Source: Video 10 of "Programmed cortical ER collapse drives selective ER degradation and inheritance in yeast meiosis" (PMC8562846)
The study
The authors film live diploid budding yeast (SK1 strain) going through meiosis and spore formation, and ask how the ER, and the proteins that tether it to the plasma membrane, are organised and handled during this programme.

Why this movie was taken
It follows one ER-plasma membrane tether together with the vacuole. Cells are wild type, in sporulation medium at 30 °C in a microfluidic chamber. Green is GFP-Ist2, an ER membrane protein that tethers the ER to the plasma membrane; magenta is Vph1-mCherry, which marks the vacuole membrane. Wide-field (epifluorescence) time-lapse, one frame every 30 min for 30 h (61 frames); printed clock in hr:min, 00:00 to 30:00. Single panel with both colours merged. Scale bar 2 µm. Several cells are in view; the caption refers to one cell shown in Fig. 2 D, but does not say which one it is in this field.

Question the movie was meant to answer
How do the location and amount of the Ist2 and Vph1 signals change over the time course, and how do any changes in the two relate in time?

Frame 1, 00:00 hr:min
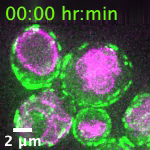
These diploid cells still have a largely mitotic-looking layout, with ER tethered to the plasma membrane and vacuoles enclosed by membrane. Ist2 is anchored in the ER, and its long cytosolic tail is known to bind plasma-membrane lipids, so its signal marks where cortical ER is held against the surface. Here it forms patches and short bars around each periphery with gaps between them, as expected of a patchy sheet-and-tubule network; the small lower cell has a nearly continuous rim. No cell shows a clear Ist2 ring around a nucleus, so most of the tether is cortical, though wide-field haze could hide a weak internal pool.

Vph1, a membrane subunit of the vacuolar proton pump, outlines one large round vacuole in the upper-left cell. The large central cell has a brighter, lobed cluster, and the lower-left cell has several thin, irregular outlines. These differences probably reflect vacuole fusion and fission and differing starvation responses.

Nothing here indicates nuclear divisions or spores, but neither marker reports meiotic stage directly. In sporulation, four nuclei are packaged into new plasma membranes, leaving mother-cell material outside. Other work shows that the mother's vacuole eventually lyses and digests these leftovers. The movie can test whether Ist2 leaves the cortex, enters the vacuole or disappears, and whether this precedes Vph1 loss.

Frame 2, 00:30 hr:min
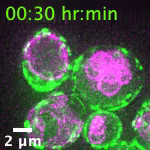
The system is still at its starting arrangement: ER remains tethered to the plasma membrane, and only the details of the network and vacuoles have shifted. Ist2 still marks each cortex, but its short bars now join into longer stretches in places, such as along the central cell's lower edge and in the upper-left cell's crescent, where cytoplasm is squeezed between vacuole and surface. Cortical ER tubules and sheets are known to rearrange within seconds to minutes, so half an hour allows complete remodelling without loss of tethering. A small focus change could also join patches.

The vacuoles are remodelling too. The central cell's cluster now shows a distinct rounded lobe, and the small lower cell's vacuole has turned from lying across the cell to lying along one side, probably by movement or rotation of the cell. Vph1 still outlines vacuoles, and no clear Ist2 signal fills them, so neither tether delivery to the vacuole nor vacuole lysis is evident yet.

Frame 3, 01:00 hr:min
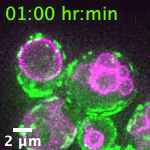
The vacuoles keep remodelling while Ist2 still holds ER at the cortex. In the central cell, the crowded cluster now reads as one large round vacuole with a thick Vph1 rim, with smaller round lobes pressed against it. The small lower cell's elongated vacuole has become compact and round. Fusion, which favours rounder vacuoles, could produce both changes, but rotation or refocusing could too, and the upper-left vacuole's crisper outline suggests that focus has shifted.

Ist2 in the upper-left cell has gone from a filled crescent to peripheral bars and a few spots, with dimmer cytoplasm between. The central cell has two parallel strands along its lower side, probably neighbouring strips of cortical ER. This looks like network rearrangement rather than tether loss. One small Ist2 spot overlies the upper-left vacuole, but it may be cortical ER above or below it; the lumen has not filled with Ist2.

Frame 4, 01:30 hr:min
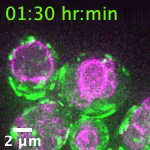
The cells keep Ist2-tethered ER at the cortex while the vacuoles change shape, so neither organelle has yet entered a new phase. In the central cell, the outer of the two Ist2 strands remains a smooth line along the lower edge, while the inner one has broadened into a patch. This fits a sheet of cortical ER curving out of the focal plane, better than ER released into the cytoplasm. The upper-left cell's crescent again resolves into separate bars, some lying between vacuole and surface.

The upper-left vacuole has flattened on its cytoplasmic side and become less round, perhaps from slight water loss or pressure from neighbouring organelles. The central cell's main vacuole now has a thinner Vph1 rim and less distinct side lobes. Its earlier thick rim may therefore have come from overlapping membranes, and fusion remains unproven. Signal over its interior probably includes out-of-focus membrane; the persistent outline argues against lysis. No vacuole has clearly gained Ist2.

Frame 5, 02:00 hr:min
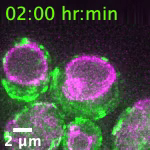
The central cell's vacuoles still form a cluster, now dominated by one oval compartment about 5 µm long under the upper cortex. Vph1 gives it a continuous rim around a dimmer lumen, while a dense rounded Vph1 patch at its lower end is probably a second vacuole or lobe docked against it. Partial fusion of the earlier side lobes would enlarge one compartment, and fusion is a common response to starvation, but rotation or refocusing of the cell could equally bring a large vacuole into section, so fusion stays unproven. The small lower cell's vacuole also now shows a clear rim and a side lobe.

In the central cell, Ist2's two sharp lower strands have become a diffuse band with a bright patch at one edge. Cortical ER may be turned face-on or out of focus; one frame cannot establish untethering. Neighbouring cells keep their cortical bars, and no vacuole lumen has filled with Ist2.

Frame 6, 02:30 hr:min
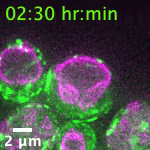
The central cell's vacuole remains a cluster of several lobes rather than one fused compartment. The dense Vph1 patch has resolved into a rounded lobe with its own outline, and a second Vph1 line now cuts across the opposite lower side of the main vacuole. These could be separate vacuoles pressed together, infoldings, or lobes overlapping at different depths. Fission within 30 minutes is possible, but a change in cell orientation or focus explains it as easily.

Ist2 again forms a sharp bar at the junction of the central and small lower cells, with shorter bars just inside the central cell. The diffuse band half an hour ago was therefore probably cortical ER turned or out of focus, not ER released from the surface. In the upper-left cell, faint Ist2 streaks cross the vacuole. Their linear form suggests cortical ER above or below it rather than tether inside the lumen, and the Vph1 rim remains intact.

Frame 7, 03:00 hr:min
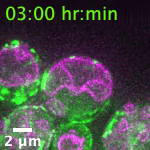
The central cell's vacuole is now clearly multilobed. Vph1 lines separate at least three compartments packed under the upper cortex, and a fainter rounded one lies near the lower-left cell. Shared walls spanning the cluster suggest vacuoles docked against each other without fusing into one. Fission is possible, but cell rotation could also expose compartments that were out of plane. Their scalloped lower edge curves around a rounded cytoplasmic region, where the nucleus probably presses in, though nothing here marks it.

Ist2 still holds ER at this cell's cortex: the bar facing the upper-left cell now hugs the outermost vacuole lobe, and a thin line follows the lower edge. The haze between is probably out-of-focus cortical ER, without a clear nuclear ring. In the upper-left cell, Ist2 gathers into thicker patches and Vph1 shows added folds or small lobes. Patches remain peripheral, so this looks like network rearrangement, not tether uptake, and Vph1 outlines persist.

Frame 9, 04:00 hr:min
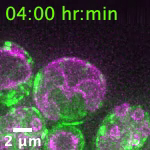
The central cell's vacuoles have spread down both flanks while staying intact, confining the remaining cytoplasm to a pocket at the lower pole. By 03:30 the Vph1-bounded lobes reached lower on both sides, and they stay there at 04:00, so this is steadier than the earlier shape changes. Docked vacuoles probably slid or expanded around the nucleus and cytoplasm, though cell rotation could contribute. Ist2 keeps its bar facing the upper-left cell, while its line along the lower right edge gave way as a vacuole lobe moved there. A dark gap now lies beside the bar at the lower junction, which could belong to either cell.

The right-hand and lower-left cells differ: they hold small round vacuoles, each a clear Vph1 ring about 1.3 µm across, while Ist2 stays in patches at their edges. The right-hand cell also has a denser Vph1 patch at its margin. The rings could be fragments of the mother vacuole or new vacuoles for developing spores; Vph1 alone cannot tell them apart. These two cells may therefore be further along than the central one.

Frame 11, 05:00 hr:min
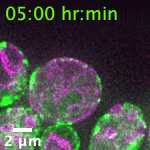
Vacuoles are still being rearranged while Ist2 keeps ER tethered at the cortex, now most visibly in the upper-left cell. By 04:30 its apparently single large vacuole gives way to an upper lobe behind a thick Vph1 wall and another lobe below, with Ist2-containing cytoplasm wedged between; this persists at 05:00. Fission is possible, but the thick Vph1 band under the cortex at 04:00 may have been a flattened neighbouring vacuole that expanded or rotated into view.

In the central cell, a small round vacuole appears at the lower pole by 04:30 and is clearer at 05:00, shrinking the cytoplasmic pocket. Its internal Vph1 walls grow fainter, perhaps because they tilt out of focus or some lobes are fusing; the retained outer outline argues against lysis. Ist2's long bar facing the upper-left cell remains, and spots and short bars stand out along the upper and outer edges, where vacuoles probably leave only a thin cortical layer. The upper-left cell's Ist2 strands have regathered into a peripheral patch, still outside the vacuoles.

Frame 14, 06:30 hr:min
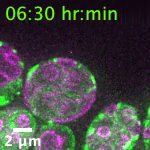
The lower-left cell is the first to give up its cortical tether. Ist2 spots still dot its edge at 05:00; by 05:30 they are gone, haze carrying both signals fills the cell, and a continuous Ist2 rim encloses a round profile about 3 µm across with one Vph1 vacuole. This is probably a developing spore that tethers ER at its own margin as the mother's cortical ER is lost. Mother-vacuole lysis would explain so abrupt a change, but this cell is only partly in view and shows no clear mother-vacuole outline to follow.

The central cell seems earlier in the same programme. Ist2's bars persist facing the upper-left cell and along the opposite edge, while faint Ist2 outlines divide the interior into about four rounded territories by 06:30. Two of these, under the upper cortex, each hold a round Vph1 body. They are probably forming spores with their own vacuoles, although neither marker labels spore membranes. The lower-pole vacuole broadens at 05:30, then flattens into a Vph1 layer along the lower right edge, where cortical Ist2 is scarce. Growing spores probably push the mother vacuole outward.

The right-hand cell keeps thick cortical Ist2 patches and its small ring-shaped vacuoles.

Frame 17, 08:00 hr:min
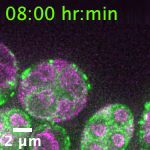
The right-hand cell now loses its mother-cell cortical Ist2. Thick patches still line its edge at 07:30, when Ist2 rims already surround individual vacuoles; by 08:00 the patches are gone and granular Ist2 mixed with Vph1 fills the space between. Four round Vph1 vacuoles, each about 1.3 µm across, persist, while the Vph1-rich patch at its margin, probably remaining mother vacuole, gives way to mixed haze in the same half hour. This fits lysis of the mother vacuole with spore vacuoles sheltered inside spore membranes, although neither marker reports proteolysis.

The central cell still tethers ER at its surface. Its long bars break into shorter patches and dots, but they stay as bright as before. Four Ist2-outlined profiles are clear inside it by 07:30, each with a Vph1 body, so its spores probably gather tethered ER at their margins while the mother's cortex still holds its own. The Vph1 layer along the lower right edge weakens first: at 07:00 it was about 40% brighter than the interior, at 08:00 only about 20%. The mother vacuole may be thinning or fragmenting there, or tilting out of focus.

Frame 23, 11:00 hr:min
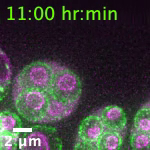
The central cell loses its cortical Ist2 in one half-hour step. Its patches are bright at 08:00 and gone at 08:30, when the brightest cortical signal has dropped by about a third. The peripheral Vph1 layer, already patchy, dissolves into haze in the same step, so the order within it is unresolved. Total Ist2 signal in the cell does not fall: haze between the spores brightens, so the tag is dispersed rather than removed. This fits mother-vacuole lysis, which in other work coincides with the loss of nuclear material left outside spores (PMC6711709). GFP resists vacuolar proteases, so the haze may be freed GFP rather than intact tether. Ist2 never visibly entered an intact vacuole first. The cell at the far right edge loses its cortical patches in the same step.

The central spores keep their round Vph1 vacuoles, and their Ist2 outlines, faint before the loss, sharpen from 09:30; by 11:00 at least three show a rim enclosing one vacuole. More ER is probably being tethered to the new spore membranes, using inherited or newly made Ist2.

Around the right-hand cell's spores the haze thins. The upper-left and small lower cells keep large vacuoles, and the upper-left keeps cortical Ist2 spots: no sporulation, no comparable loss.

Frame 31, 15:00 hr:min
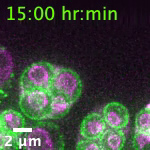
The central ascus collapses around its four spores in a single step, about four hours after the cortical Ist2 loss. At 12:00 haze still pads the space around them and the ascus is about as wide as at 08:30; at 12:30 it is about a tenth narrower, and material carrying both signals is concentrated in the gaps. The residue's Vph1 signal then thins to 15:00 while total Ist2 in the ascus stays about level. In other work, rupture of the mother vacuole leads to digestion and compaction of the ascus (PMC10890087); here mother cytoplasm, once digested, probably lost volume until the wall gave way. The far-right ascus gains bright residue between its spores by 14:00, probably the same event.

ER tethering settles into the spores' own cortices: by 15:00 nearly continuous Ist2 rims abut. The sharper rims suggest more tether at spore plasma membranes, though less overlying haze also helps. Lingering GFP may include protease-resistant fragments. The lower-left spore's vacuole outline blurred and returned, so residue probably overlay it; Ist2 entry is unproven.

The right-hand ascus's rims sharpen without such concentrated residue, while the upper-left cell keeps its large vacuole and some Ist2 patches.

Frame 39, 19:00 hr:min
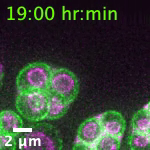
The central ascus has reached a steady state, with four spores that keep Ist2-tethered ER at their cortices and intact vacuoles inside. Ist2 rims barely change over four hours, and the two upper vacuoles hold round Vph1 outlines about 2 µm across. Tether and vacuole membrane are therefore both maintained in spores after the mother's are gone. In the lower-left spore, Ist2 spots over the vacuole come and go, so tether uptake is still unproven.

The lower-right ascus, the former right-hand cell, changes abruptly. Its spores sit apart with dim gaps until 17:00; by 17:30 they are packed together, material carrying both signals fills the gaps, and this persists. The ascus wall probably collapsed and squeezed the mother remnants together, though rolling could have exposed them. This comes about nine and a half hours after this cell lost its cortical Ist2, against four in the central ascus, so time since that loss does not alone set when an ascus collapses.

The small lower cell keeps its large vacuole and dotted Ist2 cortex, unsporulated. The upper-left cell is mostly out of view, so its fading is not protein loss.

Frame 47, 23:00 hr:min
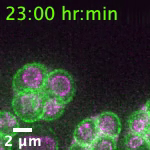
The spores are in a maintenance phase, holding ER at their cortices and keeping their vacuoles. In the central ascus, all four Ist2 rims persist over the four hours, and the two upper spores keep vacuoles about 2 µm across, whose Vph1 outlines shift only slightly. The lower-left spore is less settled: its Vph1 outline blurs, sharpens, breaks into spots beside the neighbouring spore and ends as a pale patch mixed with Ist2. Because this reverses between time points, it fits a mobile or tilting vacuole, overlying residue and focus changes better than lysis or progressive tether uptake.

In the lower-right ascus, the material carrying both signals between spores is dimmer by 23:00, perhaps from continued degradation of mother remnants, though the spores also look softer in focus. Its upper-right spore's vacuole now appears more central and broader, through either growth or spore rotation. The unsporulated small lower cell retains its large vacuole and a faint Ist2 edge, so it still shows no sporulation-type vacuole loss.

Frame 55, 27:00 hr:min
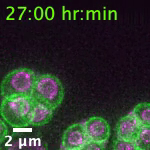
The spores remain in maintenance, each keeping its own ER tethered at its cortex and its vacuole in place, as expected without nutrients to trigger germination. In the central ascus, all four Ist2 rims persist without spore enlargement, and the two upper vacuoles keep round Vph1 outlines about 2 µm across; brighter spots on them shift between time points without a trend.

The lower-left spore still varies most: its Vph1 signal alternates between a bright spot, a blurred patch and curved outlines. At 27:00 two Vph1-rich parts flank an Ist2 streak on the side facing the other spores, leaving the outer cytoplasm clear. A lobed vacuole with overlying ER, neighbouring-spore membrane or trapped residue would explain this; Ist2 inside the vacuole is still not shown.

Between the lower-right ascus's spores, the mixed residue is weaker at 27:00, while their Ist2 rims stay crisp. This supports slow clearance of mother remnants more than general bleaching, although reduced haze could contribute.

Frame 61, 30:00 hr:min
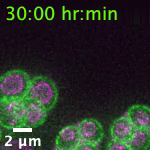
The spores stay in maintenance to the end, with ER tethered at each cortex and no sign of germination. In the central ascus all four Ist2 rims persist, and the two upper vacuoles stay round to slightly oval, about 2 µm across.

The lower-left spore's vacuole probably remains one flexible, lobed compartment. At 28:30 Vph1 traces a single rounded outline with Ist2 over one side, but by 30:00 it is scattered, with a spot near the previously clear outer cortex. Fragmentation is possible, but one final frame cannot separate it from tilt or focus, and Ist2 uptake remains unproven.

Mixed residue still lies between the lower-right spores. It dims after 27:00, but about in step with the spore rims, so this last dimming could be bleaching or focus; the mother remnants are not fully cleared.

Over the whole movie, four mother cells each lost their cortical Ist2 within one 30-minute step, two of them together and the others at different times, while their spores kept rims and vacuoles. Where a mother Vph1 layer could be followed, it broke up by the same step. That fits destruction at mother-vacuole lysis, though the movie does not show protease action.

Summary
Ist2 tethers ER to the plasma membrane, and Vph1 marks vacuole membranes. Mother cells first kept patchy cortical Ist2 while their vacuoles changed shape; by 05:00 the central cell's multilobed vacuoles lay along most of its surface. Four cells then each lost cortical Ist2 within one 30-minute step: the lower-left cell by 05:30, the right-hand cell by 08:00, the central and far-right cells by 08:30. In the central cell, faint Ist2 outlines already marked about four spores from 06:30, and its peripheral Vph1 layer weakened from 07:30 and dissolved into haze with the cortical Ist2 by 08:30. Spore vacuoles survived and spore Ist2 rims sharpened. The central ascus collapsed between 12:00 and 12:30, becoming about a tenth narrower; the right-hand one collapsed by 17:30. Spores kept rims and vacuoles to 30:00 without visible germination. In other work, mother-vacuole lysis coincides with destruction of material left outside spores (PMC6711709); the movie fits this but does not show protease action. Two neighbours with large vacuoles showed no spores while in view.

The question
The movie answers largely. Location: Ist2 is patchy at the mother cortex and is lost there in one step, but it outlines spores for about two hours beforehand and forms sharp rims afterwards. Vph1 shifts from large mother vacuoles to one main vacuole per spore. Timing: in the central cell, and in the right-hand cell with its marginal Vph1 patch, the mother's Vph1 signal breaks up in the same step as cortical Ist2. The central Vph1 layer starts to weaken up to an hour earlier, though tilt or focus could contribute; order within the final step is unresolved. Amount: the brightest cortical Ist2 falls by about a third at 08:30, yet total Ist2 signal in the central cell stays roughly level throughout, so it is redistributed as haze, residue and spore rims. Because GFP resists vacuolar proteases (PMC6711709), this does not show that Ist2 itself survives. Total Vph1 drifts down by about a third between 08:30 and 23:00, with bleaching not excluded. Ist2 was never clearly seen inside an intact vacuole. Causation by lysis remains an inference.

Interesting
1. Spores show Ist2 outlines before the mother's cortex loses its own (from 06:30 in the central cell, 07:30 in the right-hand cell). Some tethered ER may thus be set aside inside spores before the rest is destroyed. I am fairly sure of the order but not of the source. A photoconvertible Ist2 could separate inherited from new protein.

2. By 06:30 the central cell's peripheral Vph1 layer and its Ist2 bars occupy mostly different stretches of cortex. Mother vacuole and tethered ER may compete for the space outside the spores. Confidence is moderate, because one focal plane is shown. Z-stacks with a lumenal dye at one-minute intervals, with and without vacuolar protease Pep4, would test this and the order of loss.

3. Ascus collapse follows cortical Ist2 loss by about 4 hours in the central cell but 9.5 hours in the right-hand one, and residue carrying both signals remains between spores. Collapse may depend on when the wall yields or digestion finishes. I am sure of the delays, less of the cause, since rolling could mimic the later one. Immunoblots for free tags with pep4Δ controls, plus a wall stain, would tell.

